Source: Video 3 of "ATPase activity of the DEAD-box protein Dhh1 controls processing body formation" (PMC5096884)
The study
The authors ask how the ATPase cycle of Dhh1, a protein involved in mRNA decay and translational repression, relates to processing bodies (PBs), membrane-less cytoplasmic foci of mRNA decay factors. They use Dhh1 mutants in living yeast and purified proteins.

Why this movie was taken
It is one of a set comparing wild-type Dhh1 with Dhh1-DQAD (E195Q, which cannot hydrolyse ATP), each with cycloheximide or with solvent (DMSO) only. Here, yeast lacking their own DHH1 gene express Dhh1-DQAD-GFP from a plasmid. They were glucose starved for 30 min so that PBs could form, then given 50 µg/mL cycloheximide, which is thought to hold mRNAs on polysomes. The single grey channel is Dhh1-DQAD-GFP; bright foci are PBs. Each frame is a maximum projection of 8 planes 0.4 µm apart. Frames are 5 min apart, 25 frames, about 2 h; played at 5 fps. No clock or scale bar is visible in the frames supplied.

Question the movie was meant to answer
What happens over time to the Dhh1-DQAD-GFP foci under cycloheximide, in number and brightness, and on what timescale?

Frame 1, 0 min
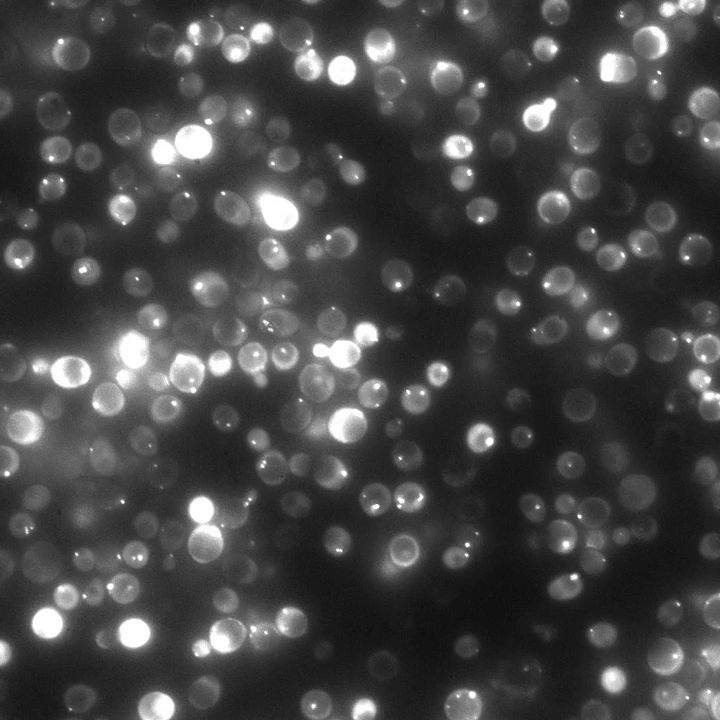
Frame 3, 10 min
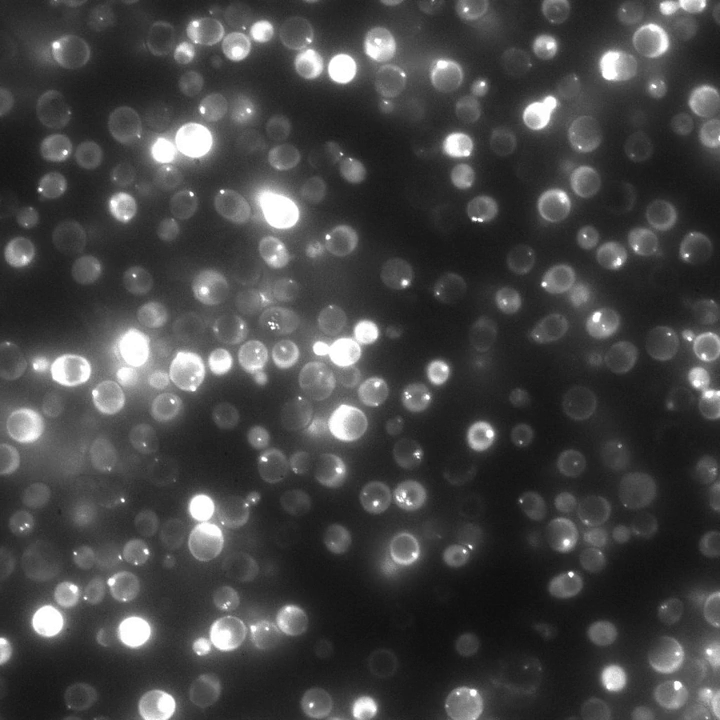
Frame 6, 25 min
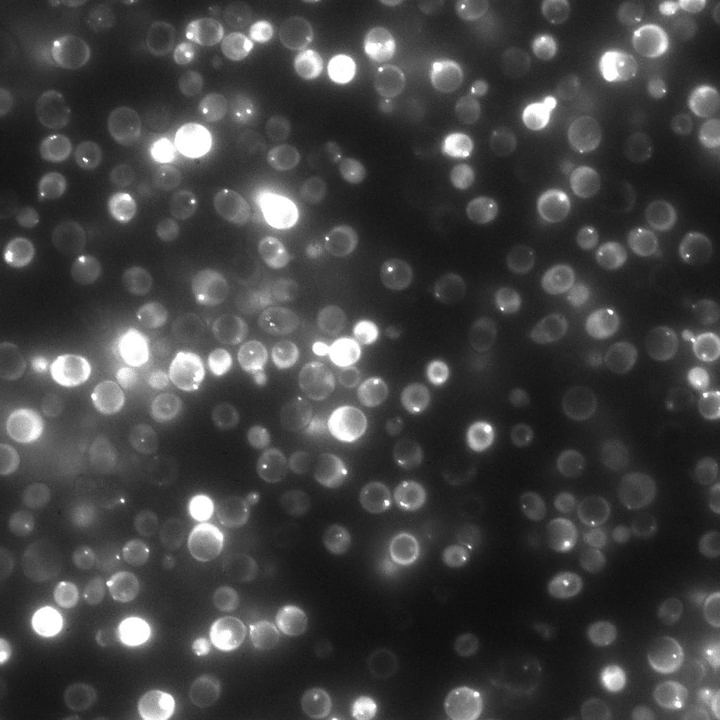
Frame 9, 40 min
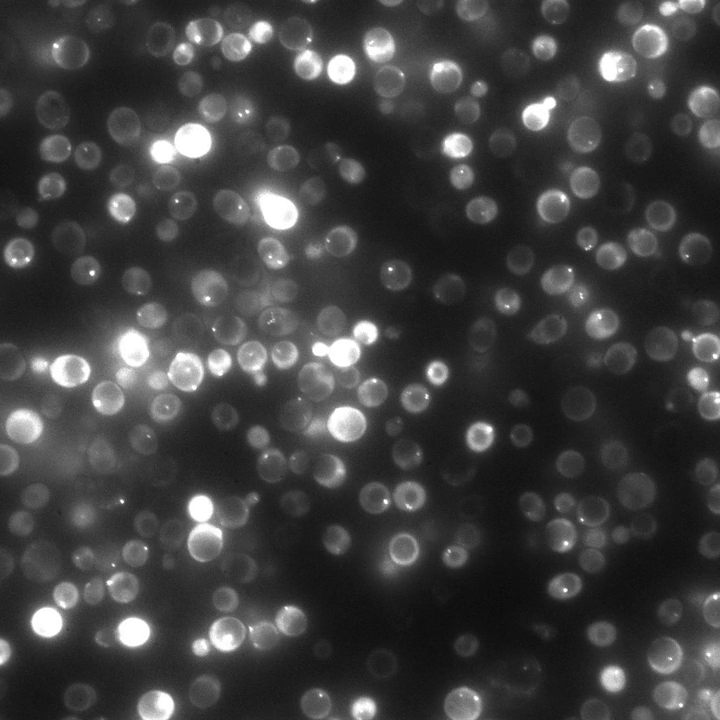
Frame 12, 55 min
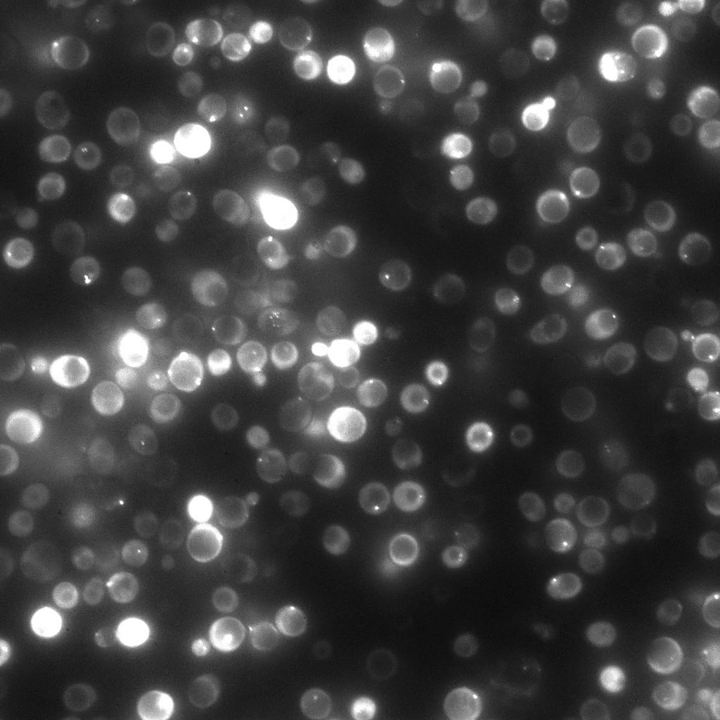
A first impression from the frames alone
A persistent swarm of small spots: fast bodies, possibly inside the vacuole. Seen: this cell shows a changing cluster or chain of small spots over the dim interior in most frames for two hours, where most neighbours have one or two rim foci. The spots neither merge into one large body nor disappear. Established: maximum projection can record one moving body once per plane, and yeast can deliver RNP granules to the vacuole by autophagy. Inference: a body that jumps between planes must move much faster than the rim bodies, which is surprising in starved, crowded cytoplasm but natural for a particle in the vacuole lumen. The alternative is several bodies that resist fusion. A vacuolar particle would not be a processing body under Dhh1 control, and its persistence would not report RNA clamping.

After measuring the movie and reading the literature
Restless spots over one yeast cell's vacuole
In one starved yeast cell, glowing spots stay over a dim round area that is probably the vacuole (the cell's digestion compartment) and are rearranged in every picture for two hours, but the flattened images cannot show whether they are inside it or whether they are one body or several.

What is missing comes first. Separate planes, a vacuole dye, an untagged strain and autophagy mutants would decide this finding, and none is available. Three of my own tests also turned out weaker than they looked.

The swarm is real, in one cell. In 25 of 25 frames the cell shows a fresh arrangement of 2 to 7 spots, never more than the eight planes that were projected. The pattern in one frame says almost nothing about the next (correlation about 0.1), whereas the 11 other multi-spot places listed in this movie score 0.84-0.95. Drift is under 3 pixels. At frame 8 the light drops sharply while 178 foci elsewhere stay sharp, so this is not a general loss of focus. The first reader's persistence needs correcting: the signal falls roughly ninefold over two hours, though spots remain at the end.

The spots keep to a dim round area. I fitted this area without using the spots: 83 of 95 spots lie in it and 94 of 95 within two pixels of it, although it covers only 27% of the cell. The area is most likely the vacuole, since vacuoles take 40% of cell volume in starved yeast. Being inside is less secure. An earlier result, that spots crowd the centre as in a filled ball (70%), fell to 37-39% with the blind fit, below the 55% expected. Bodies lying on or around the vacuole therefore remain possible. I put the lumen at 55%.

One body or several is open. The limit of eight and the joint swings in brightness suit one body caught once per plane. But cells with many separate foci swing nearly as much (0.12-0.30 against 0.35), and 2 of 5 such cells pass the test meant to reveal one body crossing the planes. I put a single body at 40%.

A strict scan found no second example in three other movies. A looser scan gave hits in both DMSO movies that I did not all inspect; those seen had many cytoplasmic foci.

The paper plots foci per cell and does not discuss this cell in the passages and figures opened. RNA-granule proteins in yeast vacuoles are already known in mutants, and proteasomes in starved cells. What is left is one cell with Dhh1-DQAD. Origin, content and autophagy are untested, and one cell cannot alter a count over more than 100 cells.

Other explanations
Place and number are separate questions, so the figures below overlap. (1) Several bodies that do not fuse, wherever they are: FOR, 3-7 sharp spots in most frames and a brightness swing not clearly beyond multi-focus cells. AGAINST, count never above 8. 60%. (2) Cytoplasmic bodies on, above or below the vacuole, or in a fold of it: FOR, the blind-fit distribution is not centre-filled and spots reach the disc edge; mobile cytoplasmic foci are common in Video 2. AGAINST, almost no spots away from the disc. 40%. (3) Autofluorescent vacuolar particle without Dhh1: FOR, moving vacuolar 'dancing bodies' are general knowledge. AGAINST, as bright as the GFP foci; no untagged control. 15%, inside the vacuolar reading. (4) Sick or dying cell: FOR, strict scan finds it once. AGAINST, stable outline and cytoplasmic level 115 to 103. 10%. (5) Drift, focus or splice artefact: AGAINST, drift under 3 px, other foci steady. Under 3%.

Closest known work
PMC4536325 (opened) is nearest: stress-granule proteins Pab1-GFP and Ded1-mCherry collect in intravacuolar structures in ydj1 and atg15 yeast; it cites Buchan et al. 2013 (not opened) for autophagy of stress granules. Same: RNA-granule proteins inside vacuoles. Different: stress granules, sodium azide, mutants; no Dhh1-DQAD and no rapid motion in the passages read. PMC4811765 (opened): glucose starvation slows cytoplasmic mRNPs to about 0.013 um2/s and raises vacuole volume to 0.40 of the cell; no intravacuolar particle in the passages read. PMC6886873 (opened): proteasome-GFP enters the vacuole lumen of starved yeast; different cargo and days of starvation. PMC9700044 (opened): isolation of autophagic bodies from atg15 yeast; no match for Dhh1, P-body or movement. PMC4632068 and PMC6459490 on Dhh1 were seen only as search openings. What is left as new: one unexplained cell with Dhh1-DQAD-GFP spots over its vacuole. Moving bodies in yeast vacuoles are general knowledge that I did not locate in an opened paper.

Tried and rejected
Brightness order along the shortest path, meant to prove one body crossing planes: 2 of 5 control cells also pass, rejected as evidence (its first run, a check, returned no output). Within- versus between-frame distance: 9.05 against 9.33 px, p = 0.036, too small to show one trace. Central filling of the disc: lost when the disc was fitted without the spots. Joint brightness swing as proof of one body: CV 0.35 against 0.12-0.30 in multi-focus cells; single relocating foci in the main movie range 0.14-0.87. First cluster scan swamped by cell rims. Low frame correlation is not specific: single relocating foci in Videos 2 and 4 give 0.02-0.2. The 178 reference foci were selected on frames 6-11, so they exclude a general focus slip but not local events. Diffusion speed not calculated: plane interval and pixel size not given.

